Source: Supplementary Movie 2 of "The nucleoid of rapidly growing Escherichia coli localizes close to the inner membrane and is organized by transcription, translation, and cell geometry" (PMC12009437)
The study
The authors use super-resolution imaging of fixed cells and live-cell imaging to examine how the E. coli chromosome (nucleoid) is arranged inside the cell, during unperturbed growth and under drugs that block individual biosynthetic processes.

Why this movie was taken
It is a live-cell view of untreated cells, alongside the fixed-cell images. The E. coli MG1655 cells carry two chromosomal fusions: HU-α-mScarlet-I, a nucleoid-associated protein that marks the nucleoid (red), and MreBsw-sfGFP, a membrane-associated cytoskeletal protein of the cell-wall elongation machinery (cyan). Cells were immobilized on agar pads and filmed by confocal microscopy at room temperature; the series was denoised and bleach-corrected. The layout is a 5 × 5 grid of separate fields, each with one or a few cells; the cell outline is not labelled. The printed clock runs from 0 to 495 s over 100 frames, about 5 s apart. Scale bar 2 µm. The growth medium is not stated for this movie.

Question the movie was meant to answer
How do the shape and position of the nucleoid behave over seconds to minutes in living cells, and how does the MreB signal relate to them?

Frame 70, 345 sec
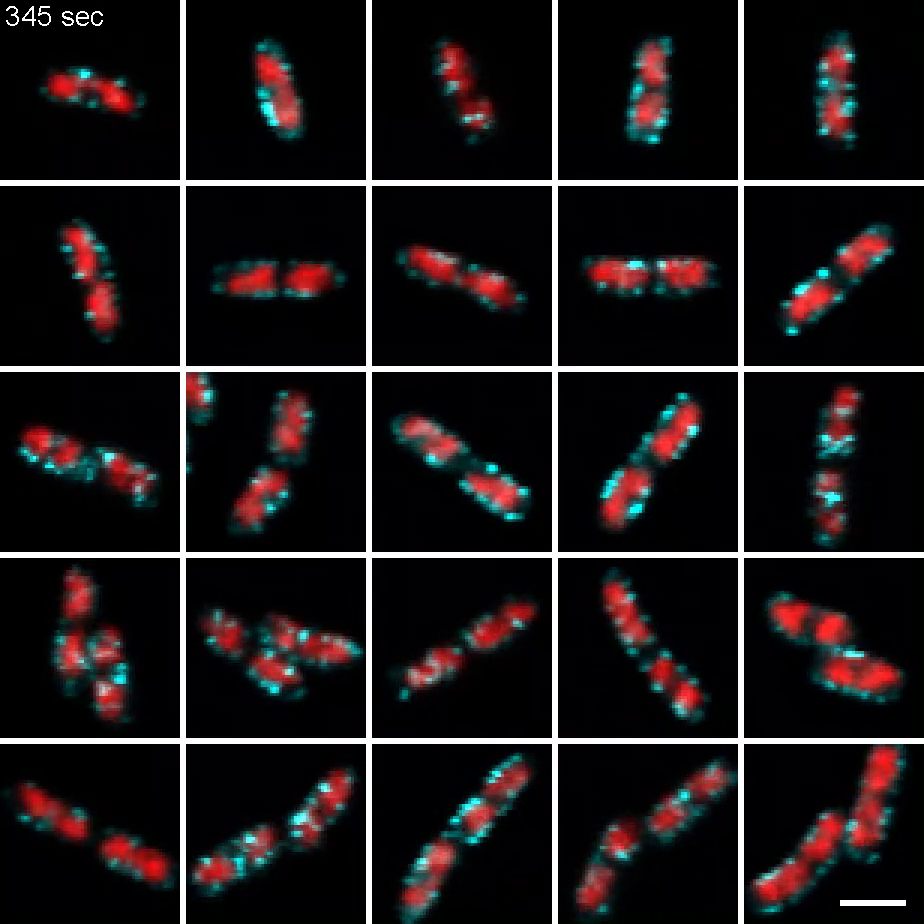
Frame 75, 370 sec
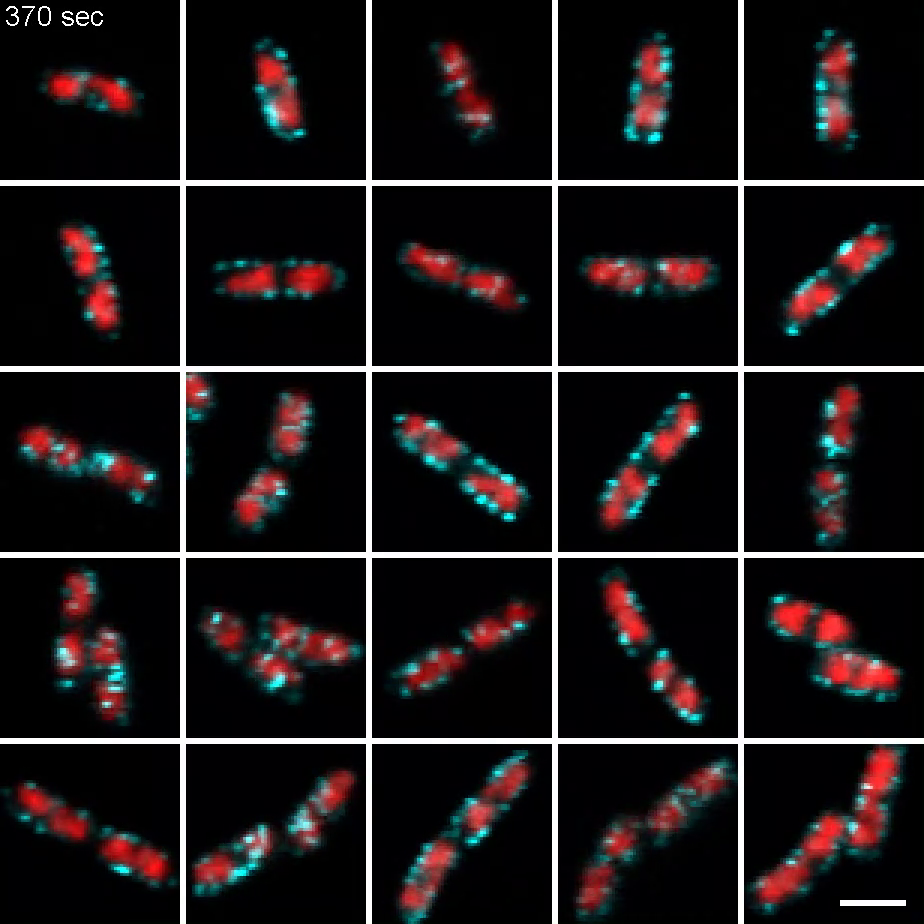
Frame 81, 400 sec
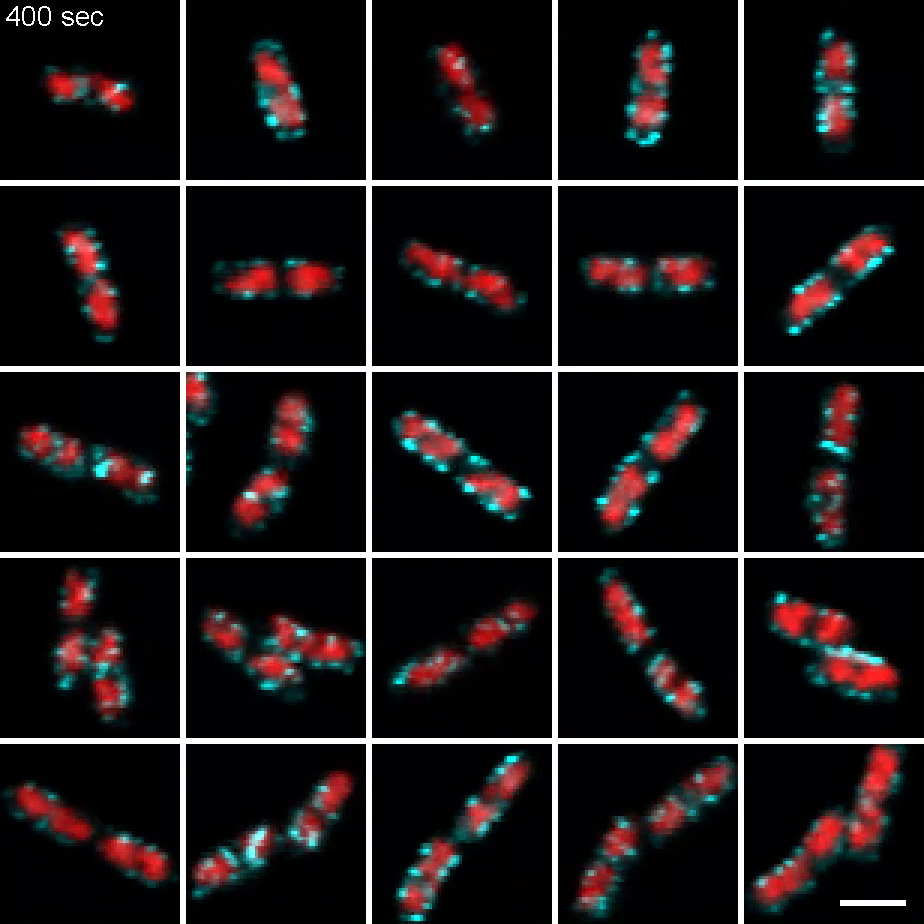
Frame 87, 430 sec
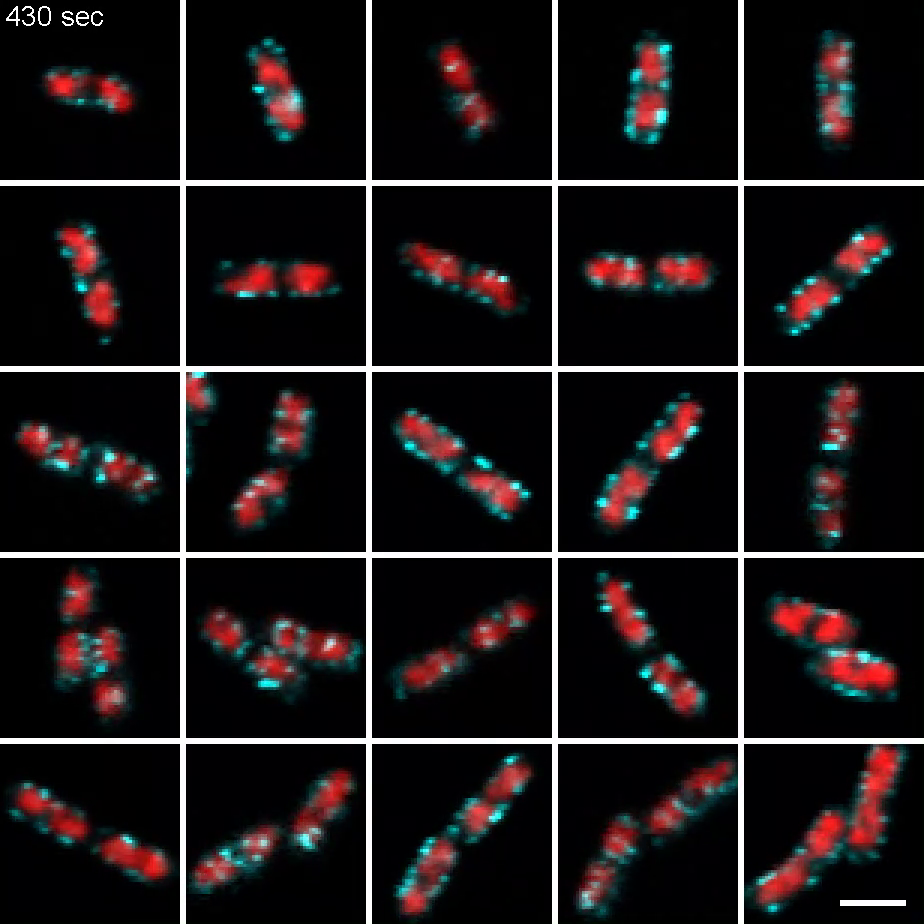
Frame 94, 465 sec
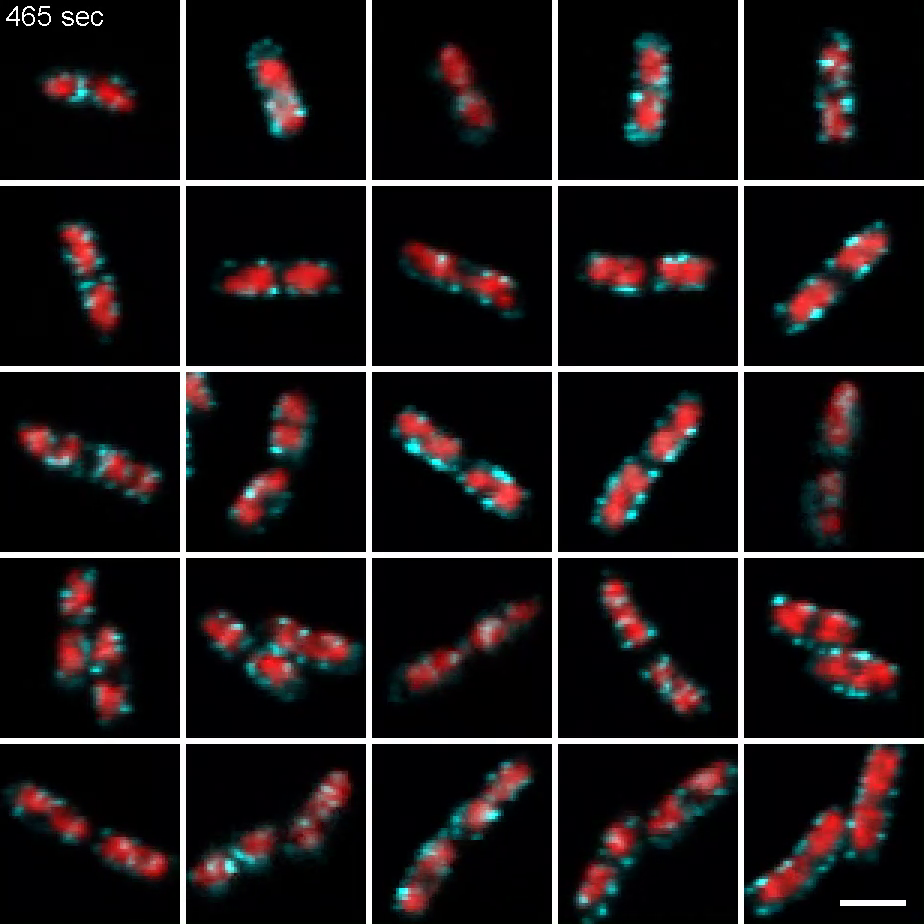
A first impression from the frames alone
DNA and MreB interleave as transverse stripes when the section grazes the membrane. Seen: from about 380 to 430 s the lower nucleoid breaks into short transverse HU-α segments. MreB bands seem to lie partly between these segments rather than simply on top of them. The upper nucleoid of the same cell stays smooth. The notes explain the patchiness as focus or tilt, which accounts for when it appears but not for alternation between the markers. Inference: close to the membrane, DNA may bulge outward in the spaces between MreB filaments, either because the elongation machinery occupies the membrane there or because transertion tethers DNA elsewhere. The midplane nucleoid would look unaffected, so whole-body nucleoid immobility does not rule this out. Thin sectioning, denoising, pixel size and additive overlay could mimic it.

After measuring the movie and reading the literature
MreB bands cross a two-lobed nucleoid by chance
In one of three cited cells the DNA and MreB signals briefly alternate along the cell, but such moments are no commoner than in mismatched frames, and across 21 single-cell fields the two signals show no general avoidance at confocal resolution.

The first reader saw the lower nucleoid of a long E. coli cell break into DNA stripes with MreB between them, and suggested that DNA bulges outward between MreB filaments. Part of the picture is there, but the general claim fails.

First, the evidence in its favour. In row 4 col 4, frames 77-88, the short-term DNA and MreB fluctuations do oppose each other along the cell (-0.278; 0 of 71 time-shifted pairings as low). The effect is about 1.4% of DNA signal per SD of MreB, and it is absent in the two-dimensional version. The other two cited windows are positive. To learn whether that one window is special, I scanned 336 equal windows. Eleven were as negative (3.3%), fewer than the 5.4% found when DNA and MreB came from different times. This is what chance phase would give.

The DNA does not break up. Peak counts are unchanged or lower in 3 of 3 cited windows. In the lead cell the cleft was already deep in frames 51-76 and remains after frame 88, though it was shallower early in the movie. What increases is MreB, whose bands cross the inner lobe. In 21 of 21 fields the DNA pattern outlasts the MreB pattern over 50 s. In one of three examples the extra stripes exist only in the merged colours.

The decisive test is the frames where MreB lies most over the cell body. Across 21 fields the correlation there is +0.080±0.015, with 3 of 21 negative; a nominal 3% DNA dip under MreB would have turned 18 of 21 negative. The H-NS movie has 0 of 9 negative tiles. The MP265 blocks have 0 of 34, though that movie is too coarse to exclude small dips.

The weak positive value is not evidence of attraction. H.264 coding of mismatched channels reproduces +0.021 of the +0.052 seen in 2D, and the signal persists under MP265. The paper itself reports positive DNA-MreB correlation in fixed cells (Fig. 4G), shows lobed nucleoids with changing MreB peaks in live cells (Fig. S3), and finds anticorrelation only with drugs such as early MP265 and late azide (Fig. S27).

Seen: two-lobed nucleoids, transient MreB bands, one negative window. Inferred: bands arrive by circumferential motion, as described for MreB. Untested: grazing of the membrane, chromatic shift, raw data, and any displacement below confocal resolution. The conclusion covers the fields counted here.

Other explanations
1. DNA bulging between MreB filaments. Required test: negative correlation in grazing frames across cells. It came out positive, with 3 of 21 fields negative; nominal 3% dips would have shown. One window agrees, at a chance frequency. About 4%.

2. Static rim-versus-core geometry. Raw 2D correlation is -0.144 at lag 0 and about -0.13 to -0.19 at 40-frame shifts: no synchronous avoidance. Contributes to the look; about 5% as the main cause.

3. A real positive DNA-MreB association, as the paper reports. The sign fits, but the movie does not establish it. H.264 re-encoding of mismatched pairs alone creates +0.021 at lag 0 and +0.014 at lags 1-2, against +0.052 and +0.020 observed in 2D. The positive signal is also as strong or stronger in the MP265 movie (+0.078 to +0.120), which points to bleed-through, shared focus or coding. A JPEG simulation had missed this.

4. Positive coding or bleed-through bias hiding a weak negative. Taking off the simulated H.264 part leaves about +0.03 and +0.006, not negative; bleed-through itself could not be measured.

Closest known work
Nearest: PMC12009437 (opened, source paper). Same: strains, movie, DNA-MreB relation. Differs: it reports positive spatial correlation in fixed cells by perimeter, and 33-frame averages for live cells. Left as new here: only a frame-by-frame null test for alternation, a negative result.

PMC5854468 (opened, passages): MreB filaments move around the rod circumference, mainly B. subtilis; explains transverse bands, and no DNA relation was found in the passages.

PMC4488752 (opened, passages): nucleoid lobes and transertion as a radial expander in E. coli; no MreB passage returned.

PMC12187137, PMC11952301 and PMC7719821: seen as abstracts only. Five searches showed no paper on DNA-MreB alternation.

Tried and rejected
Raw 2D and raw axial correlations carry rim and nucleoid-end bias; time-residual versions were used with far-lag and cross-cell controls. Residuals against the whole-movie mean gave weak values in the named windows (-0.018, 0.068, 0.038) and missed the negative window that the local filter found. Row 4 col 5 was negative in the raw analysis (-0.096) with 14.6 px drift; it stays in the 25-tile test, where 2 of 25 were negative, but not in the 21 axial fields. My first movie 4 run failed on empty tiles and was repaired. My earlier statement that coding has little effect rested on JPEG and was withdrawn after H.264. Spatial-shift correlation falls to -0.055 at about 0.37 µm on one side and -0.034 on the other: centred on positive, not on a dip. Injection strengths are nominal, since dips follow the measured MreB profile.

